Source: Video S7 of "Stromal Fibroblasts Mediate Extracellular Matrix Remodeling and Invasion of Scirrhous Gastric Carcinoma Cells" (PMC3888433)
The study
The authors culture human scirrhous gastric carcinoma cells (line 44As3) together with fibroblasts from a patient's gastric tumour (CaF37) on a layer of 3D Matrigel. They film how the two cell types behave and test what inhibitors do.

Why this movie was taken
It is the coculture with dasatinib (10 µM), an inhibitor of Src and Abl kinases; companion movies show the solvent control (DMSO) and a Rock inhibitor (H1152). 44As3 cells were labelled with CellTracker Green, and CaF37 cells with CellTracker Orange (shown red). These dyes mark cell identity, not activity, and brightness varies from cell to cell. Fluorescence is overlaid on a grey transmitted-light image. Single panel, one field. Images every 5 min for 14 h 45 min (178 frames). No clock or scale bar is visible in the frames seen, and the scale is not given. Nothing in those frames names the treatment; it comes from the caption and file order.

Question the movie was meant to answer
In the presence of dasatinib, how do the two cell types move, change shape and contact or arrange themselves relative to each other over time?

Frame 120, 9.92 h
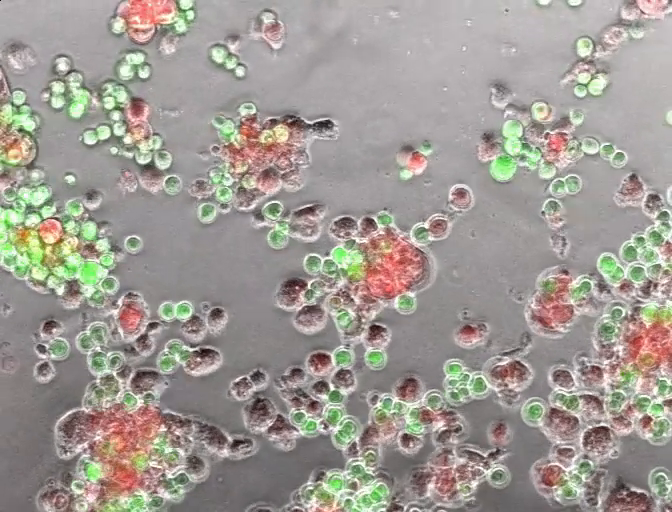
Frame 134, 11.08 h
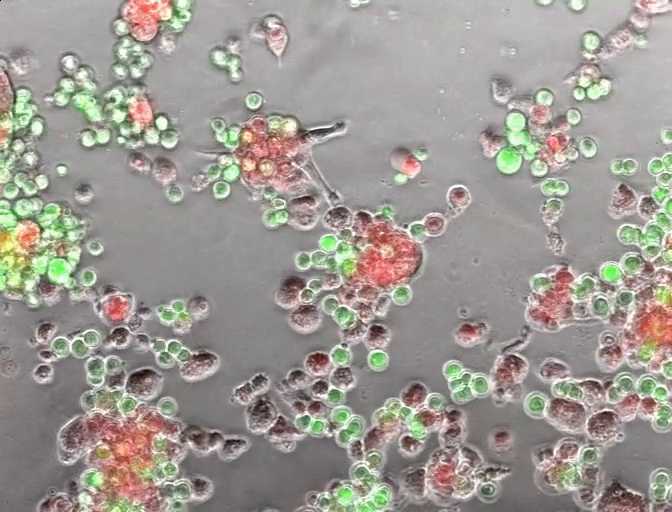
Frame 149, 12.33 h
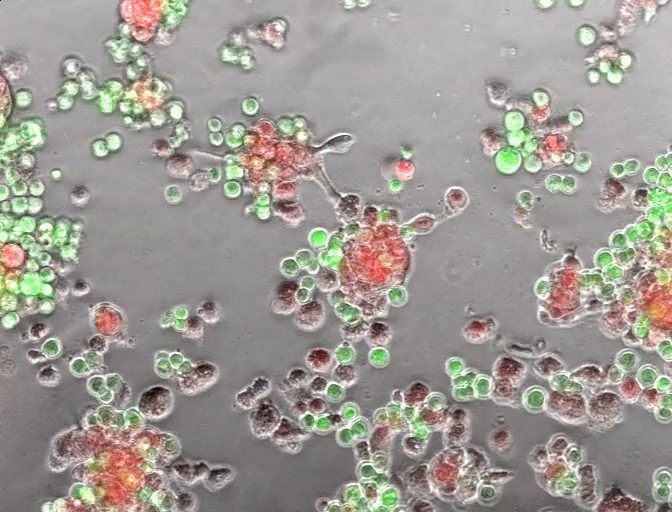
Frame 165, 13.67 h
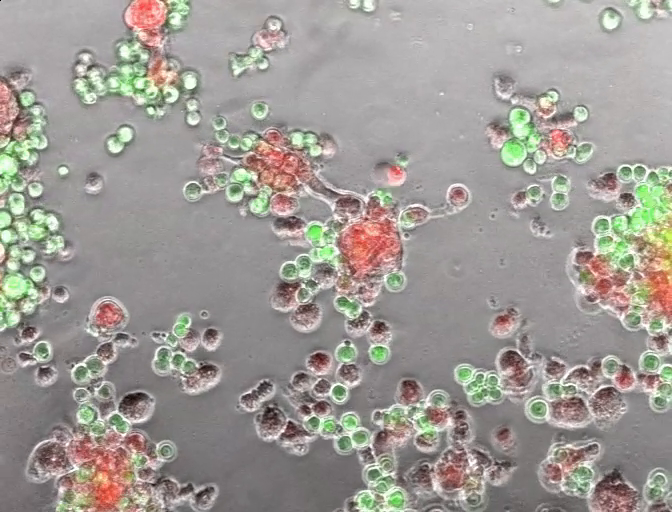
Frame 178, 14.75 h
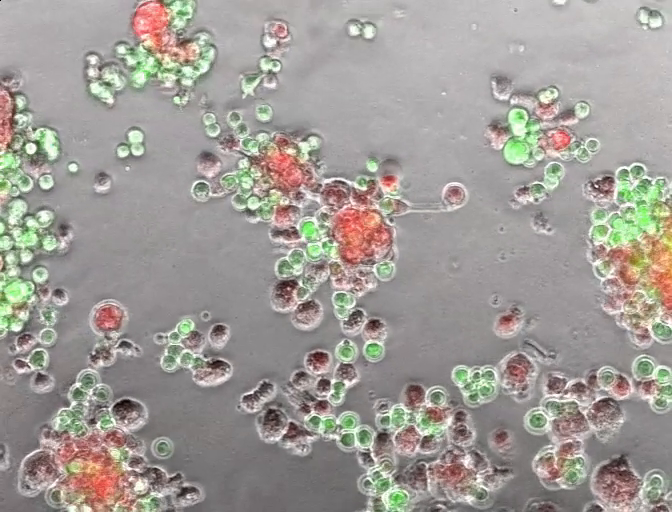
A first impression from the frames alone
Unlinked cells drift together across open gel and reverse direction as the central link starts pulling. Seen: the small stranded 44As3 cell and the granular cell near it shift slightly toward the left-hand group until about 12.2-12.6 h. They then move back toward the central clusters by roughly one carcinoma-cell diameter or more by 14.75 h (by eye). The isolated 44As3 pair also moves that way late on. No process to any of them is visible. The tethered outer cell and the small right-hand cluster hardly move, and the solitary CaF37 cell barely shifts sideways, so uniform stage drift is unlikely. The reversal falls close to the time when the cluster-to-cluster link shortens. Inference: these cells may ride on gel that is pulled first by aggregates at the field edge, then by the central clusters. That would be long-range mechanical communication through the matrix despite dasatinib. The notes describe one link-free traveller elsewhere, but not this coherent reversal.

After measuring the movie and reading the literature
Stranded cells partly ride moving gel
In one dasatinib-treated coculture, two stranded cells drift left and then back right, and the gel beside them moves right during the return, so the return is probably largely carriage by the gel; what pulls the gel was not tested.

The cause of this motion could not be tested: there are no beads under dasatinib, no link cutting and no second dasatinib field. What follows is one field.

Two of the three named link-free objects do what the reader described. The granular cell drifts left, turns at frame 147 and returns 22 px; the small carcinoma cell turns at 152 and returns 18 px. Both returns exceed a carcinoma-cell diameter, judged by eye. The carcinoma pair was already going right two hours earlier. One named control fails: the solitary fibroblast moves sideways by about 25 px. The reversal is real but staggered.

Stage drift does not explain it, because the tethered cell and upper-middle gel move about 2 px or less while left-hand gel moves 13-20 px. A smaller rightward shift affects much of the right-hand side.

The key test was whether gel specks beside the cells move too. They do during the return: over frames 153-171 the gel moved 13 px beside the small cell (cell 15.5), 17 beside the pair (cell 23) and 8 beside the granular cell (cell 15.6). The method recovered known shifts. The return is therefore probably largely carriage. Several measurements go against a complete account. Gel and cell steps correlate at 0.5 or better in only five of nine tracked objects. Longer-lag gel estimates are smaller. Gel beside the small cell barely moved left while the cell did. Some active movement is not excluded.

What pulls the gel is inferred. Shortening between the two central clusters speeds up at frame 147, overlapping one of three turns. The moving gel is level with the left-of-centre cluster and its left-pointing process, seen from about frame 121. Yet shortening started earlier, gel motion hardly fades towards the far left, and gel on the right moves the other way relative to the clusters. Release of the off-screen aggregate is a serious rival. A focus disturbance at frames 119-123 blurs early timing. "Communication" is not shown.

A crude screen also picked up out-and-back gel motion in all three other movies measured, so it is not specific to dasatinib; cells were not tracked there.

The source paper shows beads drawn to clusters without inhibitor and reports that dasatinib spares myosin phosphorylation and gelatin disruption. I found no 3D gel motion under dasatinib in the text and figures opened; Figs S4-S5 were not opened. Traction through Matrigel between separated cells is known. What remains is a modest new case: gel still moves under the drug, and stranded cells partly ride it.

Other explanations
1. Uniform stage drift: rejected as main cause by upper-middle gel and the tethered cell. A 3-7 px rightward shift on much of the right side over about frames 153-171 may add a little.
2. Release or recoil on the left (about 25%): gel at the far left (x 0-70, y 70-140) moves right 12 px, and gel motion hardly decays away from A. The edge aggregate is off screen; not testable.
3. Pull by cluster A's own left-pointing process, not the A-B link (about 30%): the process appears at about frame 121 and gel beside it moves right over frames 123-150, before the isolated cells turn. The focus disturbance at 119-123 blurs this onset.
4. Active crawling or unseen fine processes, contributing most of the motion (about 20-30%): cells move farther than the gel estimate, and early leftward motion of the small cell is not matched by local gel.
5. Cells sensing and answering a distant pull: untested; nothing seen requires it.
6. One shared reversal set by the link: counts against it. Only 1 of 3 objects turns within the link's change-point interval; link shortening starts at about frames 125-130; gel on the right moves away from the central clusters, with large rightward values near the right edge.

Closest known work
Nearest: PMC3888433 (source; opened). Same: cells, gel, beads drawn toward clusters, clusters joined by protrusions, contractility spared by dasatinib. Left as new: natural gel specks moving under dasatinib in 3D, and stranded cells going the same way and back in one field.
PMC9424768 (opened, passages): smooth muscle cells on Matrigel plus collagen attract each other by traction through the gel. Differs: directed migration; no Src inhibitor or carried bystanders in the passages read.
Abstract only, not opened: PMC6478854 (fibroblast contraction in collagen attracts macrophages, an active response); PMC11069407 (spheroids contract collagen at a distance); PMC10585335 (stromal cells in spheroid contractility).

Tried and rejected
First tracker lost subpixel position; replaced. Failed tracks not used for claims: both left-edge cells, cell at (220,330), right granular fragment, pair before frame 120. Wide gel boxes mixed unlike motions and put the turn near the focus disturbance; smaller and cell-centred boxes were used instead. Gel estimates at lags of 6 and 9 frames lose correlation in some intervals and give smaller shifts; one early near-cell estimate is negative at lag 6 although positive at lag 3, so early gel motion near the cells is unsettled. The cross-movie screen is integer-pixel and field-median-subtracted; it shows only that out-and-back gel motion is not special to dasatinib.

